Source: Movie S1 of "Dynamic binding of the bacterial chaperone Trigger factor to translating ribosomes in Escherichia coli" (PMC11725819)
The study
The authors track single molecules of Trigger factor (TF), a chaperone that binds ribosomes carrying nascent chains, inside living, growing Escherichia coli, to measure its interaction with ribosomes.

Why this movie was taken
It shows the raw data and the tracking for TF-Halo, a TF-HaloTag fusion expressed from the chromosome. Only a subset of TF-Halo is labelled, with the red-excited dye JFX549. Cells form a small colony on an agarose pad of rich medium at 37 °C; no drug treatment is mentioned. Middle panel: fluorescence, white dots being labelled TF-Halo; 5 ms camera exposure with 3 ms illumination (546 nm) per image. Bottom: phase contrast image used to find cell outlines. Top: fluorescence with cell outlines (orange) and trajectories fitted to a two-state model, state 1 (slow diffusion) magenta and state 2 (fast diffusion) green. A trajectory is recorded only when a single dot is detected in a cell. Playback is 10 times slower than reality, 20 frames per second. Scale bar 1 µm. No clock is printed.

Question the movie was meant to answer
How do individual TF-Halo molecules move inside living cells, and does the movement of one molecule change over time?

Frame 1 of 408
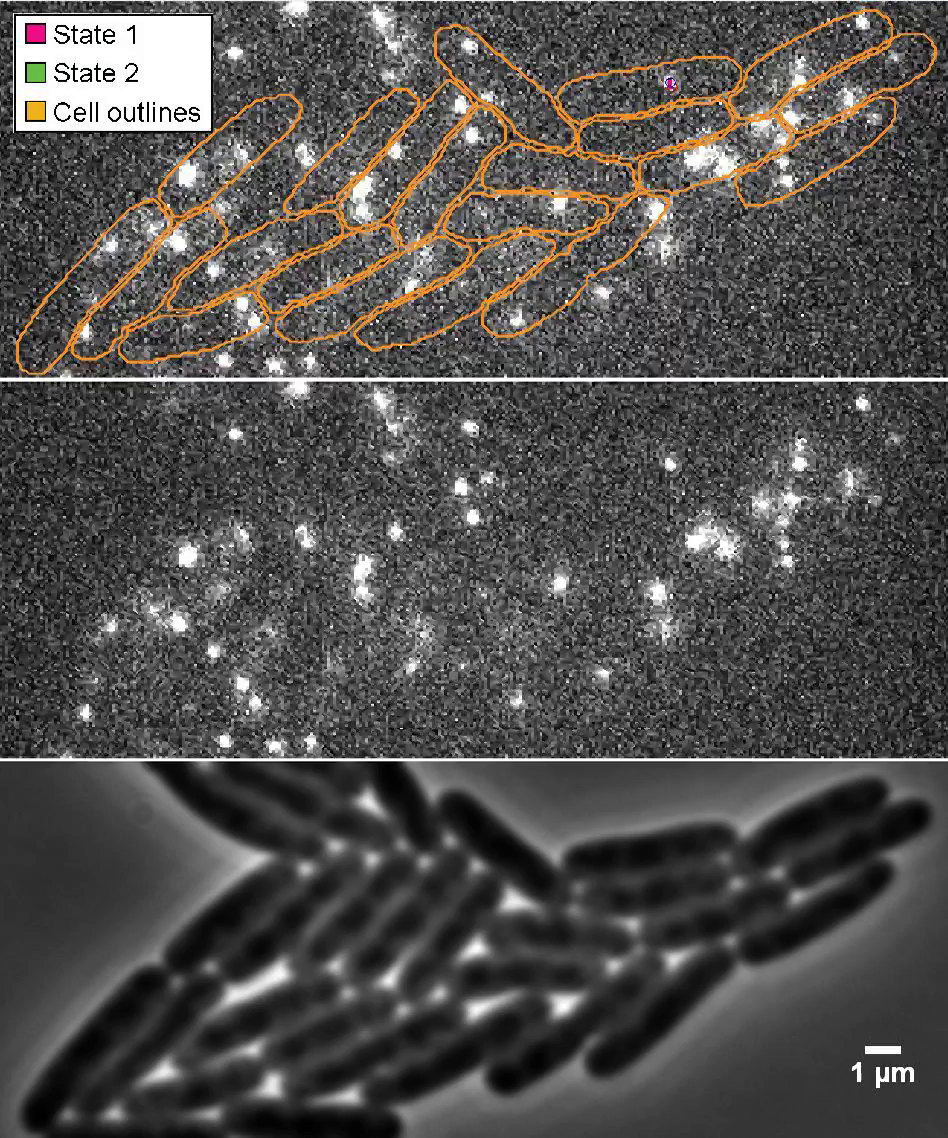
These are growing Escherichia coli rods, packed side by side in a small colony made by repeated division. Trigger factor (TF) works here as the first chaperone a new protein meets: other work shows that it docks on ribosomal protein L23, beside the exit tunnel, shields the emerging chain, then releases and rebinds. A free TF-Halo should diffuse quickly through the cytoplasm, whereas one riding a huge ribosome, often in a polysome, should move far more slowly. Mobility can therefore report binding, although the two fitted states are defined by diffusion alone, and slow motion could also reflect other large complexes. At the stated playback, images are 5 ms apart and the whole movie spans about 2 s, so the cells will barely grow while molecules may bind and leave.

At the start, many labelled TF-Halo molecules are still fluorescent, and many cells hold several dots, too crowded to follow one identity. Some dots are compact, suggesting molecules that hardly moved during the 3 ms flash; others are faint and spread, probably from fast motion, defocus or overlap. One upper-edge cell contains a lone TF-Halo, tracked and assigned to slow state 1, consistent with ribosome binding. A single image cannot show its motion; that assignment draws on the later steps of its trajectory.

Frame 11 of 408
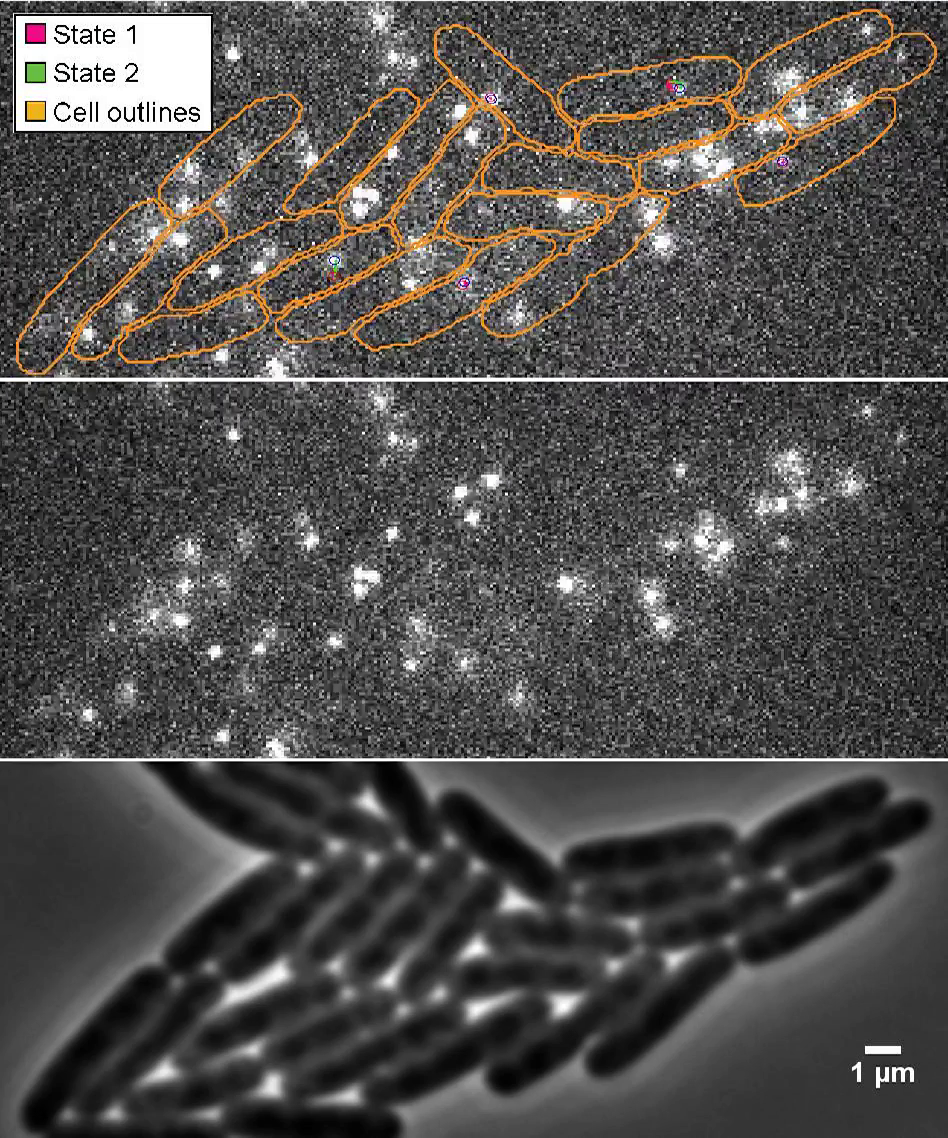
Two lone TF-Halo molecules appear to switch from slow to fast motion within these roughly 50 ms, as expected if each chaperone let go of a ribosome. The molecule in the upper-edge cell stays almost in place and then shifts about 0.3 µm, with state 2 steps added to its track. In a cell in the lower middle of the colony, another TF-Halo holds its position for several images, then jumps about 0.4 µm within an image or two and is also assigned to state 2. A ribosome, especially one in a polysome, should hardly cover that distance so fast, whereas a freed TF could.

Three other tracked TF-Halo molecules remain local and in state 1, so release is not synchronized between cells; it is probably a chance event for each molecule. Dissociation itself is inferred, and a few steps can misassign a state. How long the first molecule was bound is unknown, because it was already slow at the start.

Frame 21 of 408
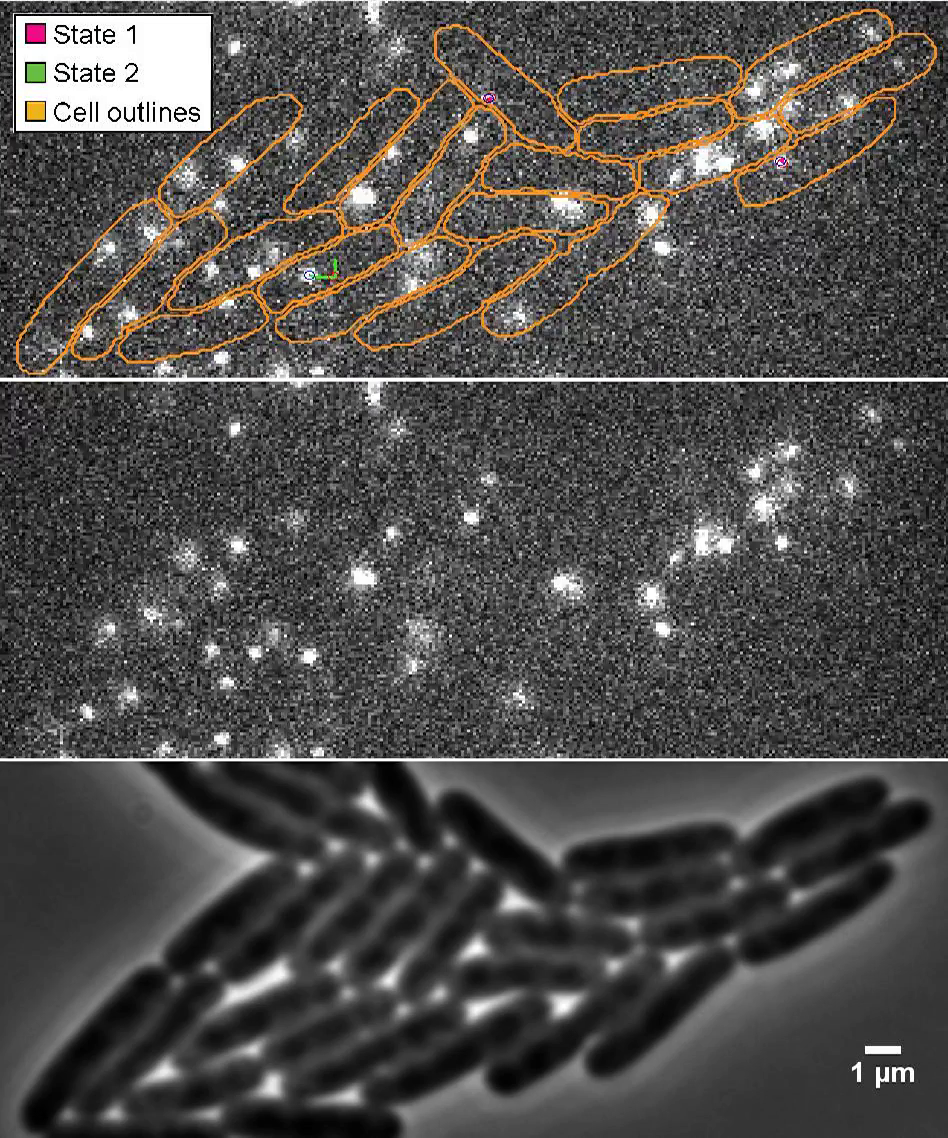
The TF-Halo that sped up in the lower-middle cell keeps exploring the cytoplasm, but intermittently. It lingers for about 20–25 ms after its first jump, returns about 0.4 µm to near its starting point, then moves about 0.6–0.7 µm along the cell. The large steps are assigned to state 2 and fit a chaperone free of ribosomes. The pauses could be brief encounters with ribosomes, but chance small steps would look similar, so the earlier single "release" reading is less clean than it seemed.

The upper-edge TF-Halo also stays mobile, adding state 2 steps of about 0.1–0.3 µm, and smears out in the last image of its track before it can no longer be seen. It probably moved too fast or left the focal plane, although bleaching is possible. The molecule to the lower right of the mobile one instead disappears without travelling, more as a bleached dye would. Neither ending should be counted as unbinding. Two other state 1 molecules, in a second, slanted upper-edge cell and in the right-hand cell, stay local throughout these 50 ms, consistent with longer ribosome binding and with chaperones changing mobility independently in different cells.

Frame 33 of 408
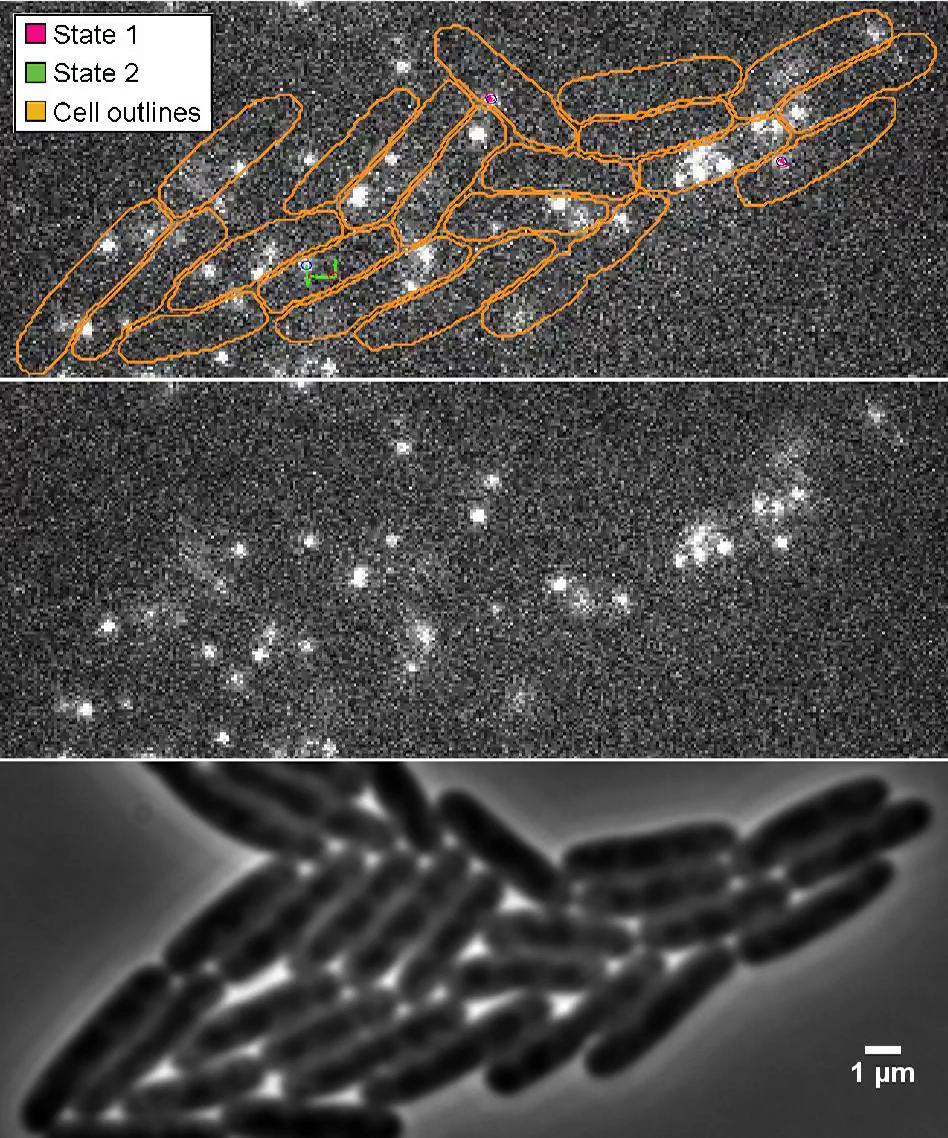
The TF-Halo in the lower-middle cell now pauses and then moves again. For about 45 ms it stays within roughly 0.1 µm of the place it had run to, and its steps there are assigned to slow state 1, as expected if a ribosome had briefly captured it. In the last 15 ms it makes two large steps across the cell's width, the second about 0.5 µm, in state 2, as if released. A pause this short rests on few steps, so a chance run of small free steps remains possible.

The two other state 1 molecules, in the slanted upper-edge cell and the right-hand cell, hold their positions to within about 0.1 µm. Their persistence supports ribosome binding lasting at least tens of milliseconds. In the first, flatter upper-edge cell, the TF-Halo that had just been lost returns as a faint, smeared signal for about three images and then disappears. Its earlier loss was therefore probably blur or defocus, not bleaching.

In a central cell, what looked like one bright spot resolves into two labelled TF-Halo molecules: one stays compact and the other becomes diffuse, as if more mobile. Chaperones sharing a cytoplasm can thus differ in mobility, though this crowded cell goes untracked.

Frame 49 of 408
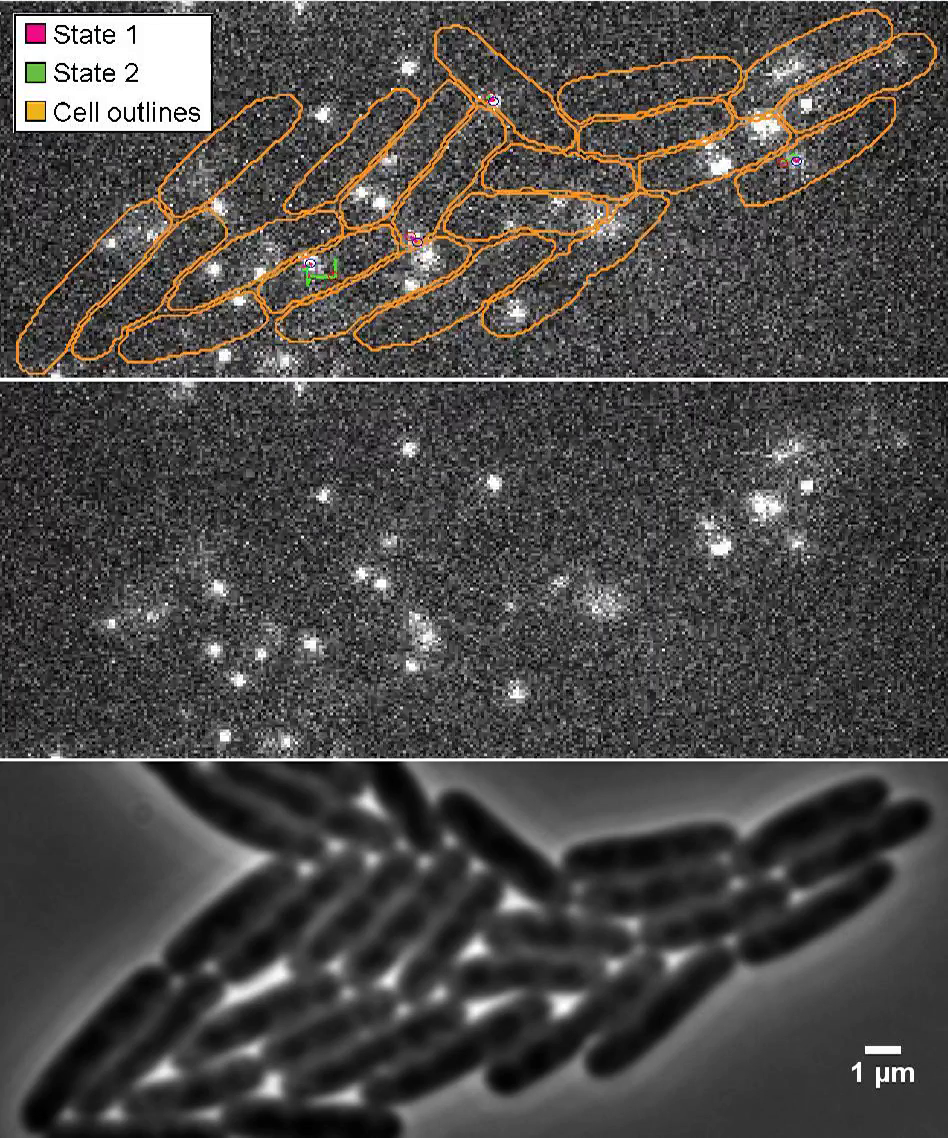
The TF-Halo in the lower-middle cell keeps alternating between slow and fast motion. After its jumps across the cell it pauses in state 1 for about 25 ms, shifts about 0.25 µm with state 2 steps, then stays within about 0.1 µm for the last 50 ms, again mainly in state 1. This repeated slow-fast-slow pattern fits a chaperone that leaves one ribosome and soon meets another. The longer second pause makes chance cancellation of fast steps less likely, though binding itself remains inferred.

Meanwhile, the long-lived slow molecule in the right-hand cell shifts about 0.4 µm with state 2 added to its track, consistent with release after more than 150 ms. It then stays near its new site, with state 1 returning, so it may have been recaptured within a few images. The slanted upper-edge molecule stays put.

Untracked molecules suggest the same two-way exchange: in one long lower cell, a diffuse signal condenses into a steady spot while a compact one near the other end becomes diffuse, although focus changes could contribute. The crowded cell loses several spots, probably to bleaching.

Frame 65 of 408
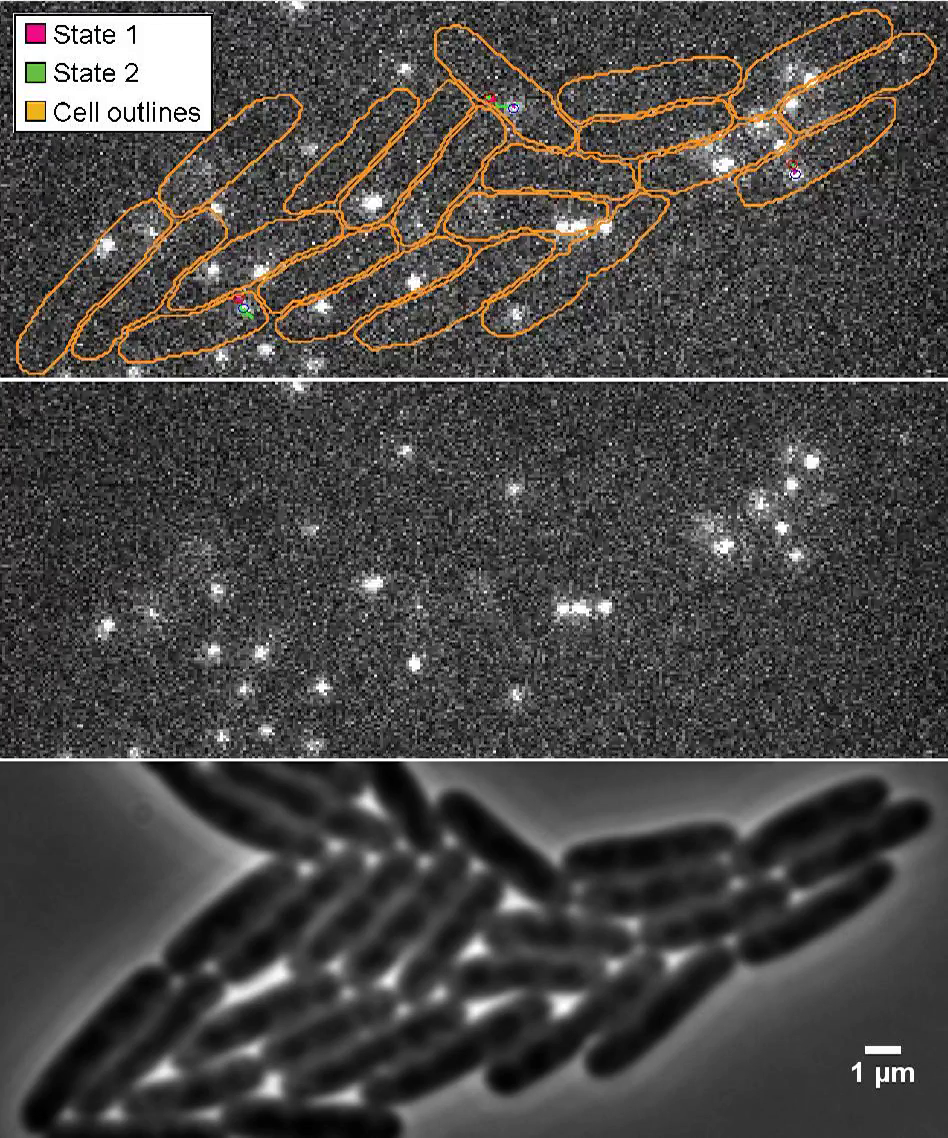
The long-held TF-Halo in the slanted upper-edge cell finally moves, as if its ribosome had let it go. After staying put for the first 15 ms or more, it dims and shifts about 0.6–0.7 µm in state 2 within about 30 ms, then lingers near its new site for the last ~30 ms, so it may have rebound. A newly isolated molecule in the lower cell likewise starts in state 1, then speeds up, travels about 0.6 µm and partly doubles back.

The right-hand cell suggests capture: its signal blurs and tracking breaks, then a compact state 1 spot appears nearby. This is probably the same chaperone, though the gap leaves identity unproven.

The lower-middle molecule creeps about 0.4–0.5 µm, mostly in state 1, adds a last faster step of about 0.3 µm and vanishes. It may have bleached just as it began to move. Its earlier recapture therefore now looks brief or less secure. In the crowded central region, a diffuse cloud gives way to three compact spots, consistent with mobile chaperones slowing, though chance positions could contribute.

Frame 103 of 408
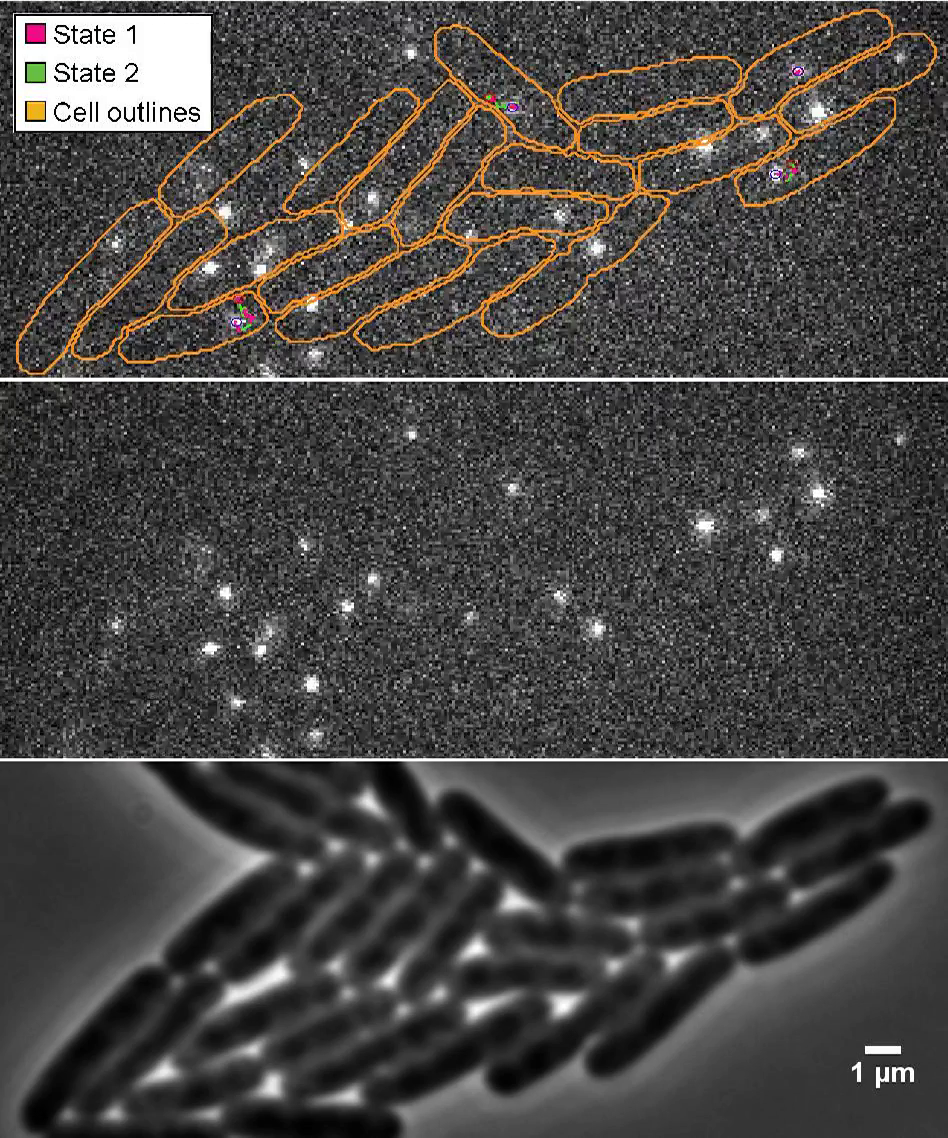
The upper-edge TF-Halo now looks firmly recaptured: it stays within about 0.1–0.2 µm of its new site through these roughly 190 ms, mostly in state 1. It dims and blurs partway, probably from defocus or small local motion, but recovers its compact shape. A lone chaperone in a slanted central cell likewise holds still in state 1 for about 165 ms, until its dim signal becomes too weak to track, so its binding time is cut off, not measured.

Other molecules are less anchored. The right-hand TF-Halo creeps about 0.5 µm along its cell, mixing both states. This could be a slowly moving ribosome complex or brief release and rapid rebinding. The lower-cell molecule also slows again after its excursion, although it still shifts several tenths of a micrometre, partly with a state 2 step.

The rightmost of the three "central" spots probably belongs to the neighbouring diagonal cell. There, a compact signal gives way to a diffuse one, then a compact spot holds about 0.6 µm away, suggesting release and recapture, though identity is unproven.

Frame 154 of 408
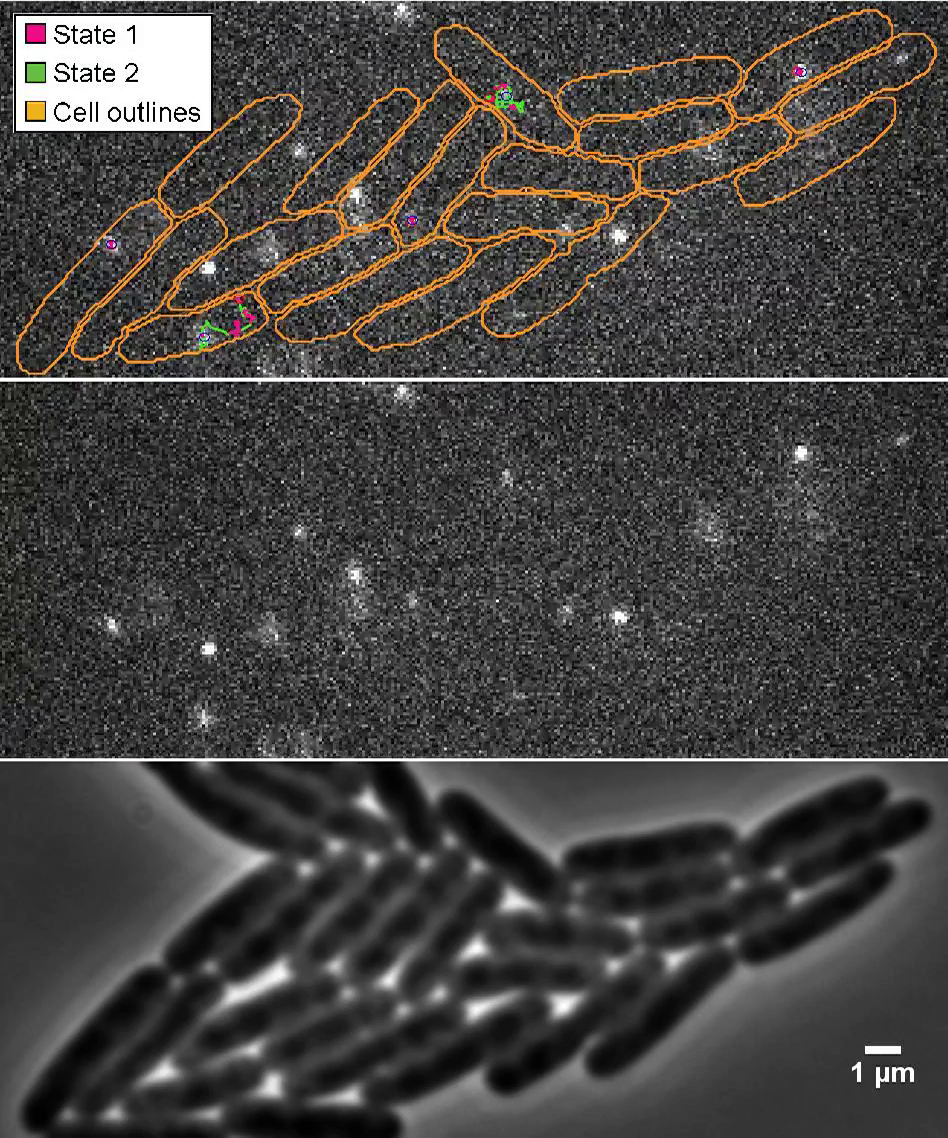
The upper-edge TF-Halo has now apparently gone through a complete binding episode. It stays at its recapture site for about 0.3 s, mostly in state 1, then moves roughly 0.7 µm in state 2, back toward where it was first held. It lingers there for about 80 ms, partly in state 1, before roaming again. Because both ends were seen, the 0.3 s dwell is less ambiguous than those cut off by bleaching, although the earlier blurring could hide a brief release and rebinding. The lower-cell molecule also holds for about 150 ms more before it travels nearly 1 µm in state 2, as expected after leaving a ribosome.

In contrast, chaperones in the upper-right cell and a slanted central cell stay local in state 1 for 200 ms or more, so dwell times vary widely. The central one is picked up again at the site where its earlier track broke, so it has probably been slow for over 0.4 s.

The right-hand TF-Halo moves about 0.8 µm with state 2 steps, stays local for some 90 ms, then hops again until its track stops. A diffuse cloud there at the end suggests it became too mobile or defocused to detect, rather than bleached. In the far-left cell, a compact TF-Halo becomes trackable, in state 1, once its neighbours are lost; a compact spot has held that place since the first image.

